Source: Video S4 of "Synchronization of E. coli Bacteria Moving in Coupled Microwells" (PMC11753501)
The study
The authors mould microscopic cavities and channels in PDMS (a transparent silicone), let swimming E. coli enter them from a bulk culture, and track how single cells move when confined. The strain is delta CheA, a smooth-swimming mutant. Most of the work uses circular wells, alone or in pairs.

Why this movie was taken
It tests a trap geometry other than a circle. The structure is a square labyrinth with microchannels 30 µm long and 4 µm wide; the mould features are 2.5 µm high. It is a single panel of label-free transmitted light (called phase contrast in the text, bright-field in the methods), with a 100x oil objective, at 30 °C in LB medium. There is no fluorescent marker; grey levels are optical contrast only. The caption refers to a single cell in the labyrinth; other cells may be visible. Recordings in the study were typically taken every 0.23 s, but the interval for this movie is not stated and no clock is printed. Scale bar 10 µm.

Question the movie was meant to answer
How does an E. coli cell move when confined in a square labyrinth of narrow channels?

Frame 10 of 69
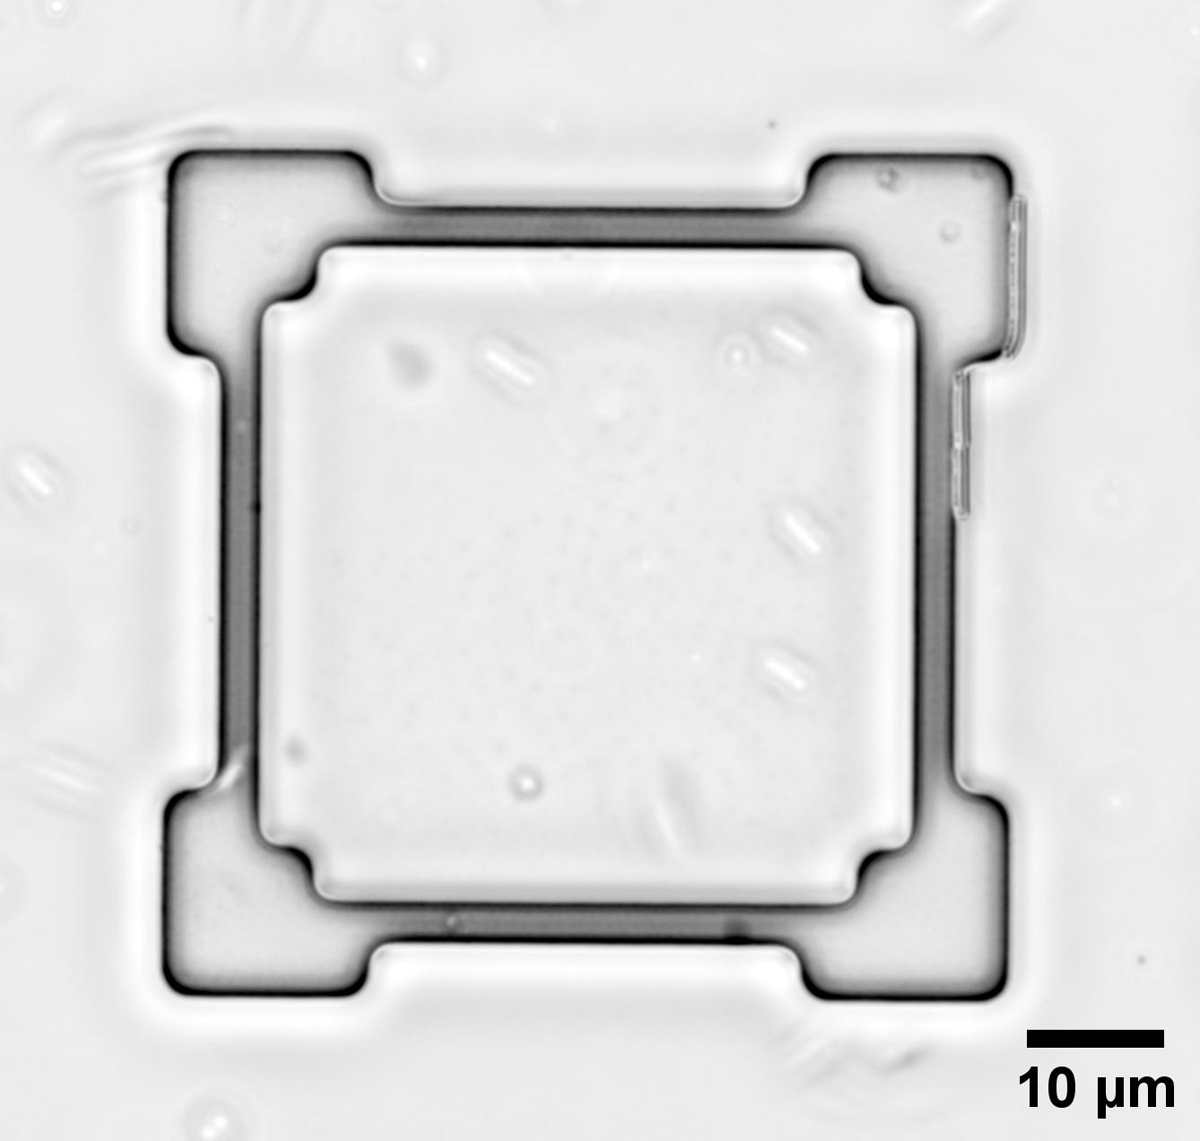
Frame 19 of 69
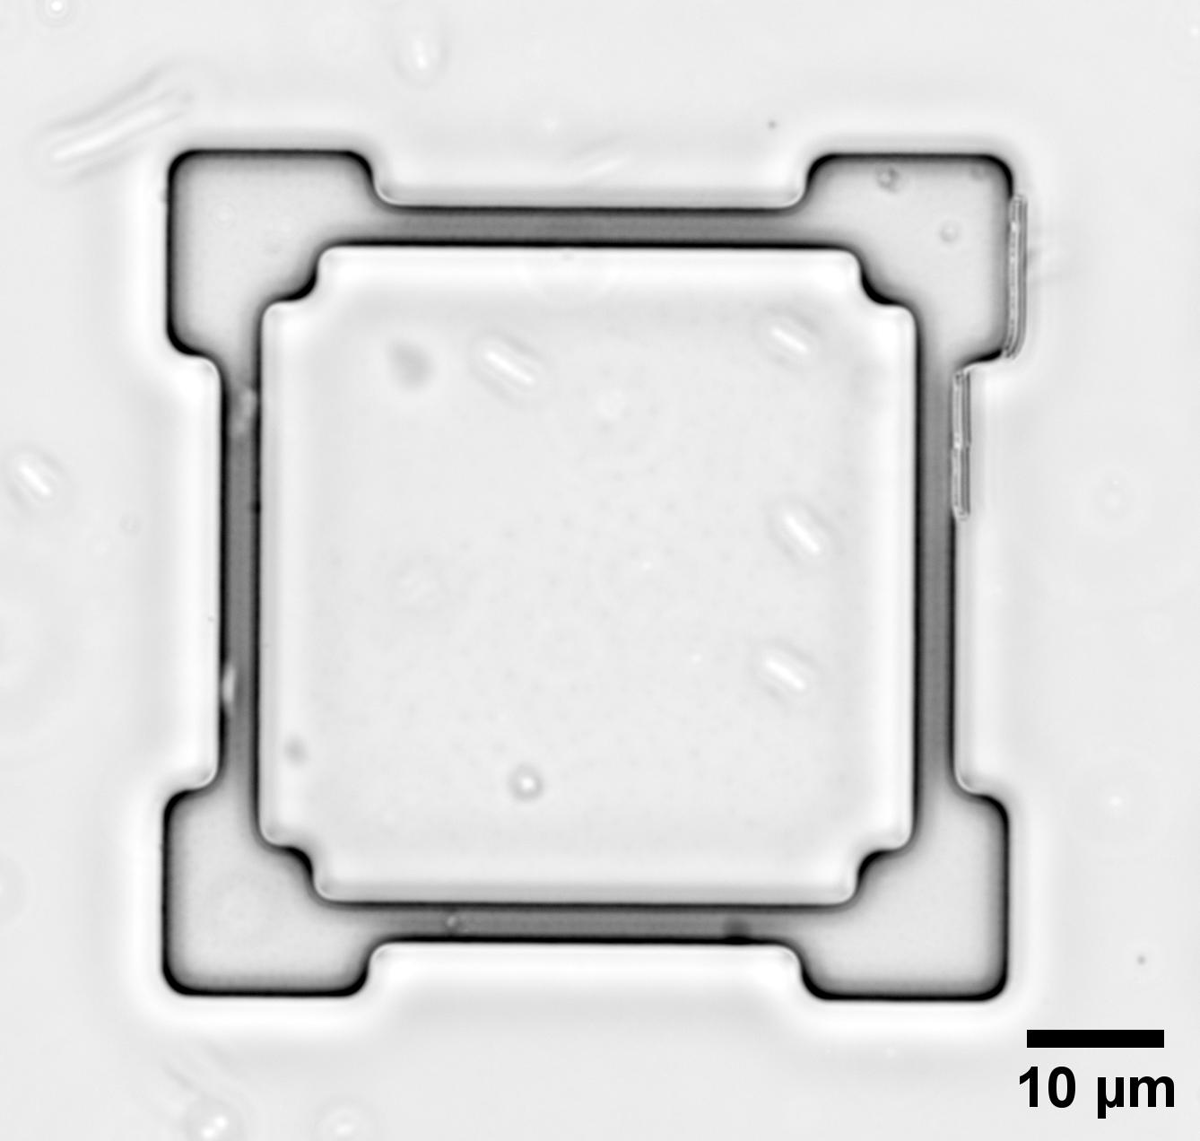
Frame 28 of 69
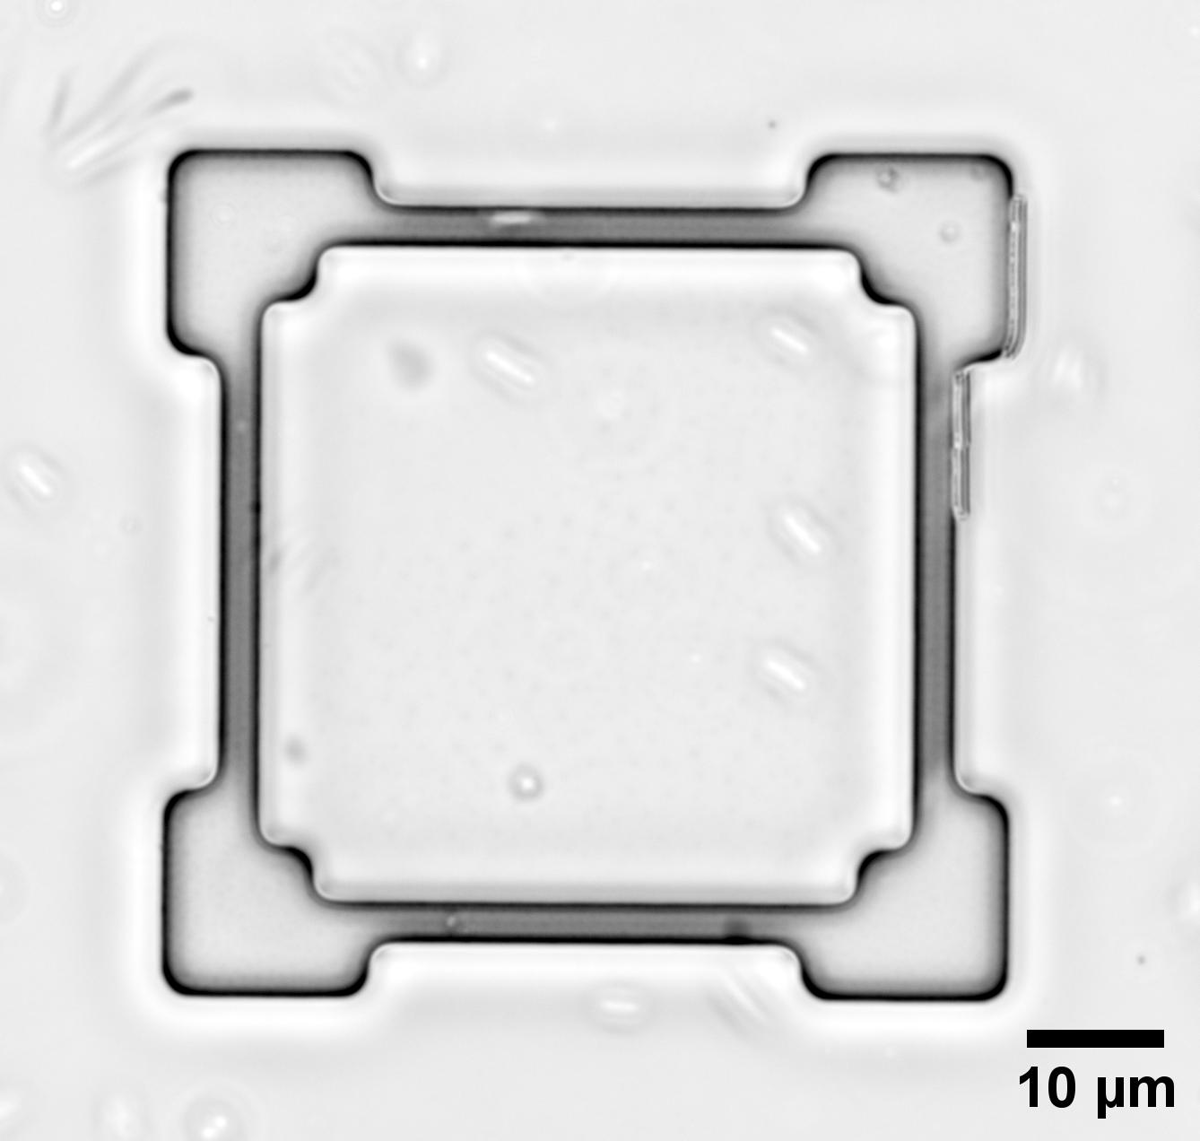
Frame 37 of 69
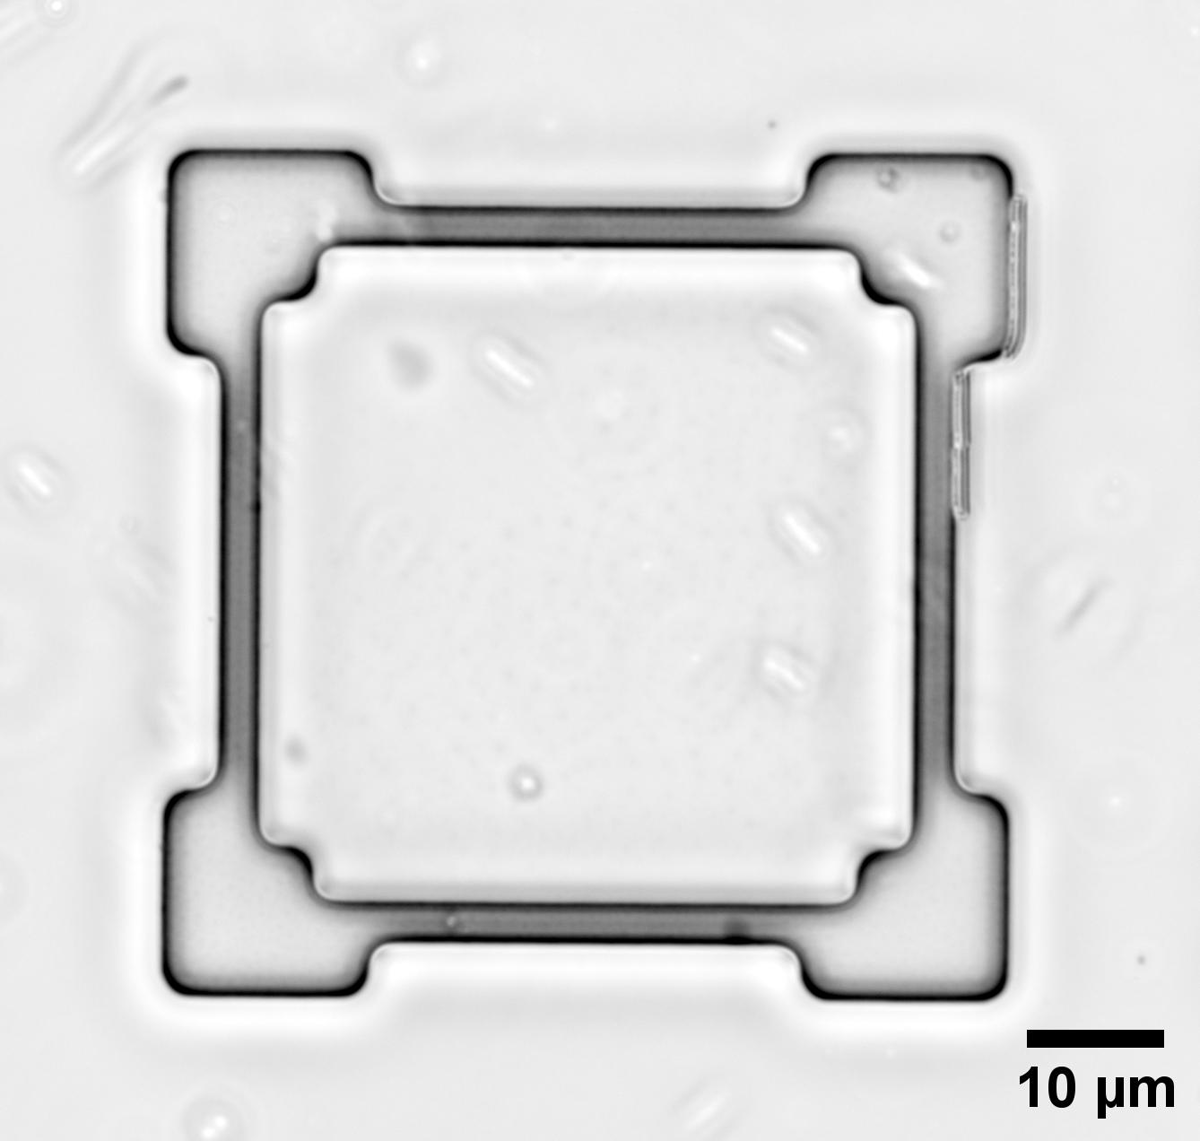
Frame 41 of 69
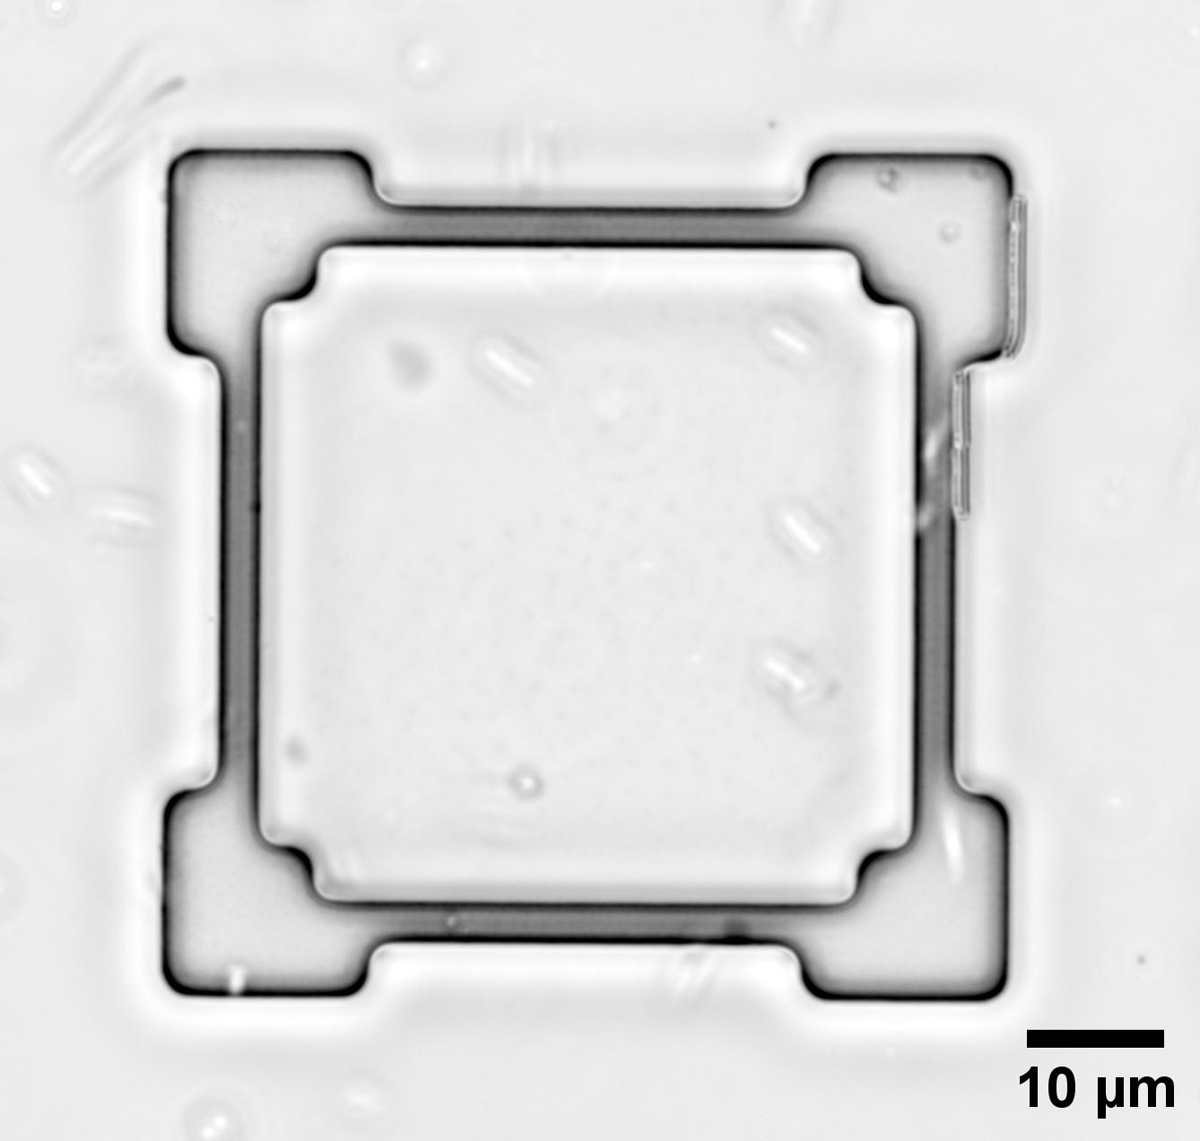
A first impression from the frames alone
One smooth swimmer links four channels in a nearly complete clockwise lap, hugging the inner island corners rather than the outer chamber walls. Seen: the cell enters the left channel around frame 10 and rounds the upper-left island corner around 20-26. It cuts across the upper-right chamber around 34-41, rounds the lower-right island corner around 49-57, and leaves the lower channel around 67-69. No reversal is visible. It takes the inside of corners and mostly does not trace the outer chamber walls. Known: smooth swimmers usually accumulate along concave walls. Inference: in this geometry the convex inner corners, or intrinsic right-hand curvature, may shorten the path and keep the cell circulating.

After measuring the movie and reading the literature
One bacterium laps a square maze clockwise
A single swimming E. coli goes once clockwise round a square ring of narrow channels, mostly along the inner wall in three of the four channels but along the outer wall for the whole of the fourth.

The reader saw one smooth swimmer link four channels clockwise and hug the inner island corners. The lap is there. The hugging holds in three of four channels, and its cause is untested.

Tracking gives one path through frames 2-69, from the lower-left chamber all the way round and back, 363 degrees clockwise with no reversal. A second linker with no hand-read waypoints chose the same path in 68 of 68 frames. The weak point is frames 16-18, where another cell drops into the left channel. The cell going up keeps the original mean speed and the one going down is faster, so I keep the identity without certainty. Frames are aligned and not duplicated.

The cell is nearer the inner wall in 10 of 11 frames of the left channel, 8 of 9 of the right and 7 of 9 of the lower, but in 0 of 10 of the upper, where it runs along the outer wall from end to end. In its first chamber it also follows the outer wall. It rounds two island corners closely and crosses the upper-right chamber in mid-space.

That crossing is a right-turning arc of radius 10.7 um, close to the roughly 10 um peak published for E. coli on a surface. For a clockwise traveller the inner wall is on the right, so right-hand swimming could produce the inner path. Two of two clean counter-clockwise tracks follow the outer wall, also their right, which attraction to the island would not predict. The count over all cells does not support a bias, however: 5 of 9 transits are on the right, including one left-hand transit judged by eye, and the three messy tracks I left out are on the left. Only one free arc could be fitted. Veering right plus wall retention is my best reading at about 65%; wall choice by entry angle alone remains open at about 25%.

The other movies agree mostly on handedness: the rectangle, the large well and the doublet show clockwise motion, while the inverted wells hold one clockwise and one counter-clockwise cell. One doublet cell crosses its channel toward its right-hand wall. None has an island to test corners.

The source paper names this movie 'Clockwise motion of a single E. coli cell inside a square labyrinth' and explains clockwise motion by right-handed flagella. The figures I opened plot only circular wells. Right-hand swimming along lane walls is reported elsewhere, with a weaker difference expected in narrow lanes. What remains is a wall-by-wall account of one cell. This is an ordinary result, scored low.

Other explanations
1. Non-chiral wall following, with the wall set only by entry angle: about 25%. For: 5 of 9 transits on the right is no bias; A in the upper channel entered aimed outward and stayed outside. Against: the one right-turning free arc and the paper's mostly clockwise cells. The movie cannot separate this firmly from the best reading.
2. Attraction to convex inner corners or shortest path: about 5%. For: 2 island corners closely rounded. Against: outer wall in the upper channel (10/10 frames) and in the first chamber (7/7); 2 of 2 clean counter-clockwise channel tracks follow the outer wall (+0.78, +0.76 um to their right; frames 17-20 and 61-64), while a counter-clockwise traveller would also be expected inside.
3. Other or unresolved cause: about 5%.
Separately, on the observation: composite of two cells through a swap at frames 16-18, about 7% (speed continuity is against it); splice, drift or display artefact <2%.

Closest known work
PMC11753501 (opened; source, nearest): same movie, same clockwise motion, same right-hand explanation. Left over as new: only the wall-by-wall account of one cell.
PMC13078776 (opened, passages): E. coli in 6-44 um lanes swim on the right-hand side, circle radius peak about 10 um, align with sidewalls on collision, and steric effects in narrow lanes (<=6 um) should reduce the left/right difference, which fits the weak bias here. Differs: straight lanes, chemotactic gradient, no corners or loop.
DiLuzio et al. 2005 Nature, 'Escherichia coli swim on the right-hand side' (not opened; cited in both).
PMC4438609 (abstract only): simulations, wall slip changes circling direction and curvature.
PMC9365388 (abstract only): single magnetotactic cells in micrometre chambers.
PMC4876399 (abstract only): sperm in channel corners; different organism and corner type.

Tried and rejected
The first wall segmentation leaked, so all distances were 0 and the tracker failed (discarded); replaced by marker watershed. A check used eye-read waypoints, hence the waypoint-free check in a check. Angular cross-correlation for rotation sense was uninformative (one well even pointed counter-clockwise); replaced by kymographs. Circle fits at frames 53-58 and 67-69 diverged; the 21-25 fit (10.7 um) and 5-10 fit (6.6 um) lie beside walls and are not counted as free swimming. Automatic tracks at frames 1-3 (-0.58 um), 49-61 (-0.39) and 60-62 (-0.18) mix crossing or stalling cells and were not counted; all three fall on the left-hand side, so leaving them out favours the right-hand reading. A population right-hand bias was tested and not found.

